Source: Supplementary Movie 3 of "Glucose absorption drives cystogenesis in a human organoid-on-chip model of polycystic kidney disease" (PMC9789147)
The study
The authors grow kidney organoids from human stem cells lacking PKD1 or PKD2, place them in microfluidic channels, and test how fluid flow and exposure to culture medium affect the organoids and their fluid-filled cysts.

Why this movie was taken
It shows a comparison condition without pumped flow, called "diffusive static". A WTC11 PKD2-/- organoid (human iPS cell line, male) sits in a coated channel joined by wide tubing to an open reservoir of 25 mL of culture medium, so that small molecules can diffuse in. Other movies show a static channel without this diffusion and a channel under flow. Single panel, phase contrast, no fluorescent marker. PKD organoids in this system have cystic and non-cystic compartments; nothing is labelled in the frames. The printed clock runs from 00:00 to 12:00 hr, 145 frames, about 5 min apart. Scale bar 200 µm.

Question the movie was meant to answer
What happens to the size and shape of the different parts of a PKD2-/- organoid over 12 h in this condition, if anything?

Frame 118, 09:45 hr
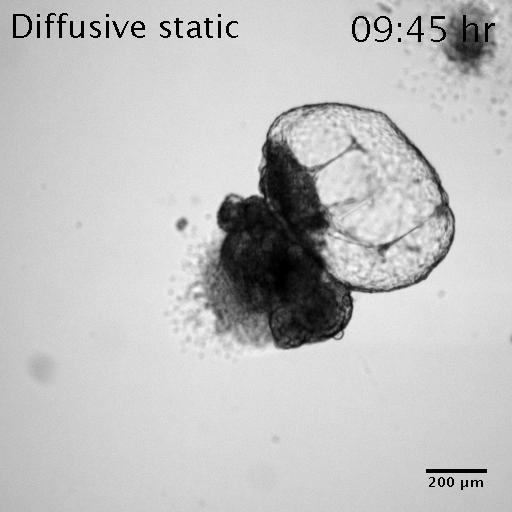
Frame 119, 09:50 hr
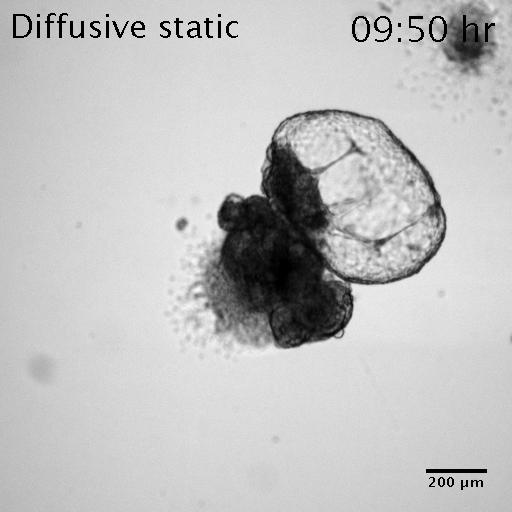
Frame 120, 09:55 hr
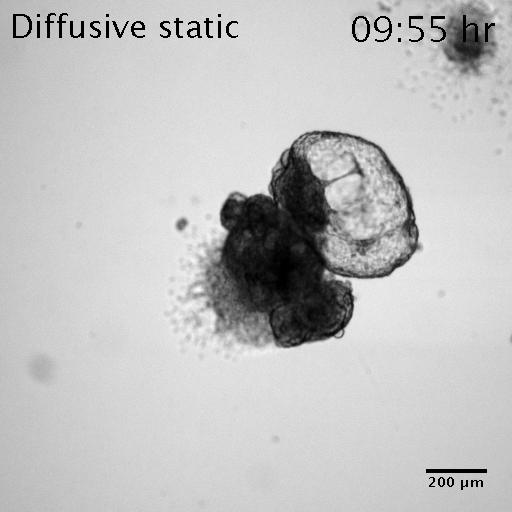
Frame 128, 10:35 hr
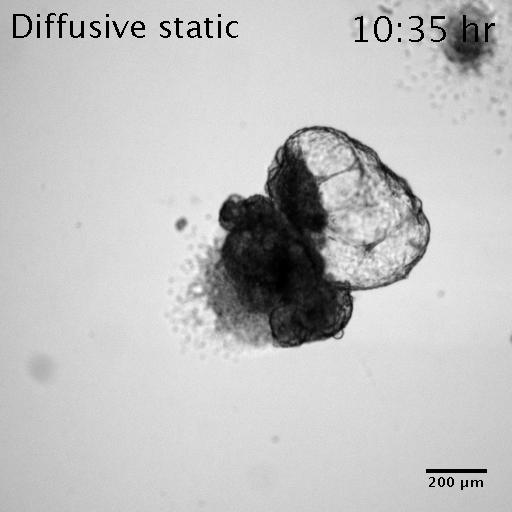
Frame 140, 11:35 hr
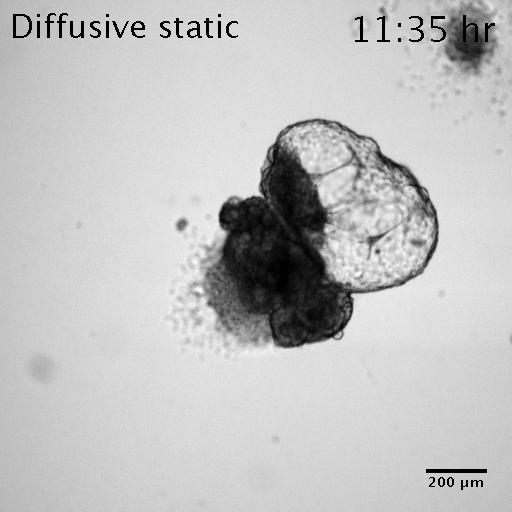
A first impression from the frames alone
One abrupt deflation, then near-immediate refilling, without pumped flow. Frames: the projected outline falls by about 40% between 09:45 and 09:55, stops shrinking by 10:00, then rises steadily to about four fifths of its peak at 12:00. The core, lower lobe and nearby particles stay put. Knowledge: pressurised epithelial sacs in other systems, such as Hydra spheroids, inflate, rupture, reseal and reinflate. Inference: the PKD2-/- cyst wall failed or a junction opened, fluid escaped, and the epithelium regained a working seal within minutes while transport continued. If this recurs, cyst size in this model is an inflate-and-leak cycle, and an endpoint measurement could badly misjudge filling rate. The background mentions no collapse.

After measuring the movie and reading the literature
Kidney cyst collapses and refills without flow
In one movie, a fluid-filled cyst on a human polycystic-kidney organoid lost over a third of its outline area within ten minutes and began refilling at once with no pumped flow, although the source paper says that swelling and deflating cycles were seen only under flow.

What is missing first: this is one event in one cyst, and the tests that would prove a leak (tracer in the lumen, z-stacks, a junction reporter, a pressure record) cannot be run on this movie.

What is seen is clear. A PKD2-/- organoid sits with access to 25 mL of medium and no pump. Its cyst swells for about nine hours, then between 09:45 and 09:55 loses 37% of its projected area, 11% in the first five-minute step and the rest in the second. By 10:00 it is stable, and it then grows in every frame to 83% of its peak at 12:00. Each step of the fall exceeds the noise more than a hundredfold and holds at every threshold. Core, debris and background stay put.

A leak is the best explanation. The texture of the cyst shrinks almost equally in both directions, to 0.73 and 0.72, which turning alone would not do, and neighbouring lobes barely change. The wall looks recoiled and darker. Regrowth starts at once, so a barrier probably worked again within minutes. The tear or open junction, its site and its closure are inference: no gap or jet is seen, and the one suspicious blob is an old particle. Against the simplest picture, the cyst also turned about 10 degrees, and early refilling was uneven, so some of the area gain is change of shape. A reservoir disturbance as trigger is not excluded.

The first reader did not know that the paper describes "breath-like" inflation and rapid deflation under flow and suggests rupture. But it says this was unique to flow and not observed in the diffusive static condition. Its traces stop at 5 h, and Fig. 2b shows this organoid only at 0 and 5 h. Its growth rate uses the maximum size, so it leaves out what follows. One diffusive-static trace in Fig. 2g also drops suddenly. The movie is therefore a counterexample to "only under flow" for a single collapse and regrowth; it does not show repeated cycles.

The behaviour is of a known kind: pancreas organoids collapse and re-expand without flow (PMC7903752), as do Hydra spheroids (PMC8664257). What is left is a human PKD cyst doing so in the condition said to lack it. None of the five other movies shows it, but the three measured end at or before 5 h.

Refilling was 1.3-1.75 times faster at equal size; the cause is open. The useful test is many unpumped cysts followed past 10 h with a dextran-filled lumen and z-stacks.

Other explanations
(1) Cyst turned, or gained height at constant volume: about 5%. For: an in-plane turn of about 10 degrees goes with the collapse, and there is no z-stack. Against: turning alone would foreshorten one axis, but both shrink equally, 0.73 and 0.72; constant volume would need height about x1.6 in 10 min (inference).
(2) Active wall contraction without a leak: about 3%. The fluid would still need an exit; contraction as trigger stays open.
(3) Internal leak into the core or another lobe: about 5%. Non-cyst side 15,244 to 14,979 px, no swelling; a change in thickness cannot be seen.
(4) Handling, pressure or osmotic step: about 5% as sole cause. Against: particles, stage and background steady, other lobes -2% or less. The reservoir column is listed as 12-20 cm; a silent pressure change as trigger cannot be ruled out but would still need a leak.
(5) Splice, focus or display artefact: <1%.
For the faster refilling: less tension or back-leak, change of shape, or richer medium. The last is weakened but not excluded: tracer glucose in the non-cystic part under 25 mL levels off by about 4 h in Fig. 3e, under 20 mL by about 8-9 h in Fig. 3d, before the collapse.

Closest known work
PMC9789147 (source; opened): same organoid type, rapid deflation attributed to rupture; under flow, and stated absent in this condition.
PMC7903752 (opened), nearest outside the source: mouse pancreas and human cholangiocarcinoma organoids in gel inflate, suddenly collapse and expand again without pumping; a model of osmotic filling and shell rupture explains it, and cycles are commoner below 400 µm diameter. Same kinetics without flow; differs in tissue, gel, and filling by secretion, whereas the source paper describes outward-facing, absorbing cysts.
PMC8664257 (opened): Hydra spheroids inflate osmotically, rupture past a stretch threshold, deflate and repeat. Different organism.
PMC11925399, PMC10307727, PMC9889654 (search openings only): recurrent rupture in Hydra; apical-out or polarity-controlled organoids, no collapse mentioned in the openings.
Left as new: one clear collapse and regrowth of a PKD2-/- cyst without pumped flow.

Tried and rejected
Expelled debris marking a tear: rejected, the blob is an old particle. Jet or change around the cyst at collapse: none found, but the ring measure is dominated by organoid edges, so it is uninformative. An earlier small collapse near 03:05-03:45: growth slows and the tip changes shape, but area never falls. Whole-organoid osmotic shrinkage: other lobes lose 2% or less. Collapse in movies 1, 4 and 6: none, whole silhouette or cyst side. Movie 7 counts by frame difference or texture segmentation: both unreliable, not used.

